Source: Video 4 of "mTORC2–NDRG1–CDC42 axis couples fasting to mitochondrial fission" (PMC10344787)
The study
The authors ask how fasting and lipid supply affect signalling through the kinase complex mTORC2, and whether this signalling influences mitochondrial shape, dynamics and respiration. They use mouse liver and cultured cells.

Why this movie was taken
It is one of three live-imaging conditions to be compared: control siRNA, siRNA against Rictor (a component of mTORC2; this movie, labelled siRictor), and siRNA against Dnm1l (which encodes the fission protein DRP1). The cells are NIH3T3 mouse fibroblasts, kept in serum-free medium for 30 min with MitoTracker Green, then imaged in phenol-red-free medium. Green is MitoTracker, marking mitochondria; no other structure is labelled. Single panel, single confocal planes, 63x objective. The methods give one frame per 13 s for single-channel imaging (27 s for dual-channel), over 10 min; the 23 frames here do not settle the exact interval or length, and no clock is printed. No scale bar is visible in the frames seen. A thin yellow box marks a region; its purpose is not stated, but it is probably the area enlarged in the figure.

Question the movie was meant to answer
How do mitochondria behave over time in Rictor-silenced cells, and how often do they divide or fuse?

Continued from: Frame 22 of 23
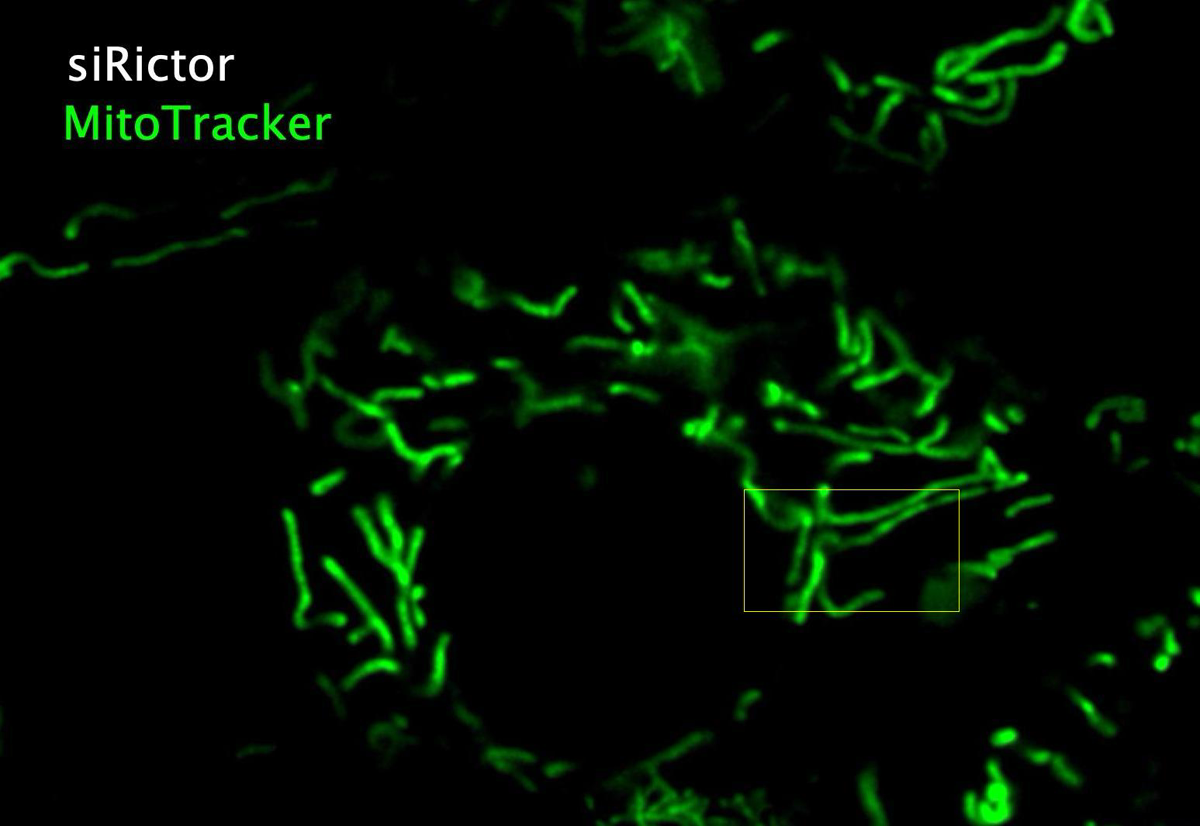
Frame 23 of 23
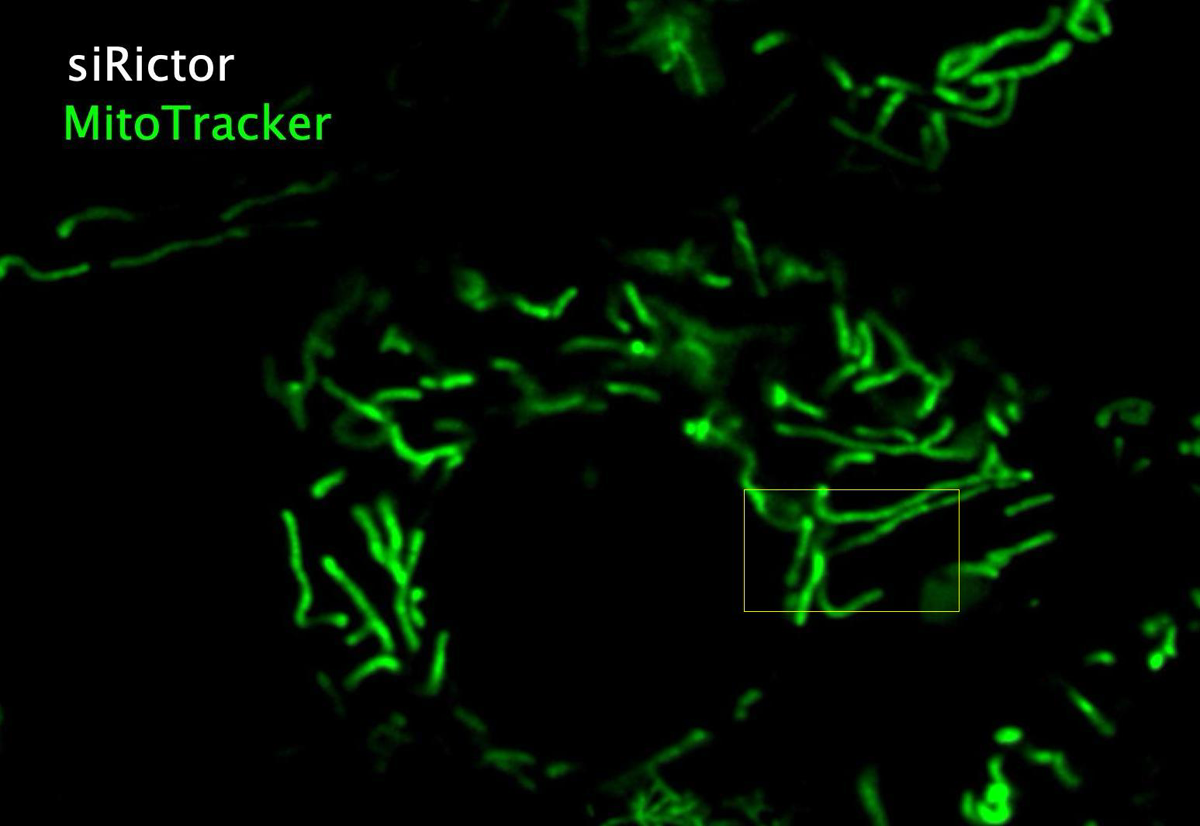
The silenced cell's long mitochondrion from the former Y has probably come apart at its bend, the second candidate division in the boxed region. The short hooked turn still present at frame 22 is gone, and the right arm now runs straight and tapers to a faint tip beside the stem's bright upper end. Tension released by DRP1-driven scission could straighten the arm that way. However, the taper and the haze between the ends fit a connecting stretch tilting out of the plane, and the movie ends before the gap can be tested.

The hooked tubule stays apart from both the rod and the short curved mitochondrion, so those earlier links were reversible. The loop keeps its contact with the rod.

Overall, these Rictor-silenced mitochondria stay mostly tubular, and local separations and contacts continue. Whether division is slower or fusion more frequent needs event counts against the control and Dnm1l-silenced movies.

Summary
Mitochondrial shape reflects the balance between DRP1-driven division and mitofusin/OPA1-driven fusion, while microtubule transport brings tubules together or pulls them apart. With Rictor silenced, the central fibroblast keeps mostly long, curved mitochondria throughout, and clear changes are local. The clock is unprinted: 23 frames span about 5 min at 13 s per frame, or 10 min at 27 s.

In the boxed region, the Y's left arm has a dim waist from frame 1, shows its clearest gap at frames 5–6, and never becomes cleanly empty. Its curled upper piece touches the lower rod at frame 12, draws back at 14, touches at 15, parts by 17, and stays joined from 18 onward. The rod and upper hooked tubule link around 15–16 and part by 21. Just above the box, the hook and a short mitochondrion are joined by a dim neck around 16–18 that is almost gone by 22. The Y's long tubule bends at 21 and probably breaks by 23. Left of the nucleus-like dark area, a bead passes from a rod to the loop's upper limb at 9–10 and back at 20–21. The optical plane moves through the cell: the upper network loses nearly two thirds of its signal while mitochondria at lower left and in the box brighten, so many gradual losses are depth effects.

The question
The movie answers this partly. Rictor-silenced mitochondria remain tubular, bend, slide, and make and lose contacts. The cleanest separations are the bead leaving the loop's limb (20–22, both ends in focus) and a bead leaving its neighbour among the short mitochondria at lower right (8–10). Either could be the parting of docked organelles. The Y's left arm and the break at 22–23 are less secure. The loop–rod contact from 18 to 23 is the best fusion candidate. Separation and joining probably both continue, but no division or fusion is proven.

Beside the companion movies, this cell's in-plane mitochondrial segments are roughly twice as long as those of the control cell, relative to tubule width, and at least as long as those of the Dnm1l-silenced cell. That fits a shift of the balance away from division, as does work in fly heart, where rictor knockdown blocks diet-induced fragmentation and DRP1 recruitment (PMC9334792). It is one field per condition, and touching tubules count as one. Steady shape cannot separate slower division from faster fusion. With unequal frame numbers, an uncertain interval and a drifting plane, rates need blinded counts over many cells.

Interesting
First, contacts reverse within a few frames (rod–hook) or about ten (the bead). They could be kiss-and-run fusions or docking without fusion. I am confident they separate, but not that they fused. Matrix photoactivatable GFP would reveal content exchange, and mitofusin or OPA1 depletion would test the mechanism.

Second, the small bead left of the dark area changes partner twice and ends with its original rod. If membranes joined each time, small mitochondria could carry contents between larger ones; if not, this is only tethering. I am fairly confident of the exchange of contacts, less so of any fusion. Faster volumetric imaging with ER and outer-membrane labels would show whether the bead is ever continuous with either partner.

Third, mitochondria at lower right stay short, resembling the control cell's, while the central cell's and those of the cell at upper right are tubular. This may reflect uneven knockdown, cell state or a different optical section; I have low confidence in any one cause, and cell boundaries are unlabelled. Z-stacks followed by single-cell Rictor and phospho-AKT (Ser473) staining would link mitochondrial shape to mTORC2 activity.

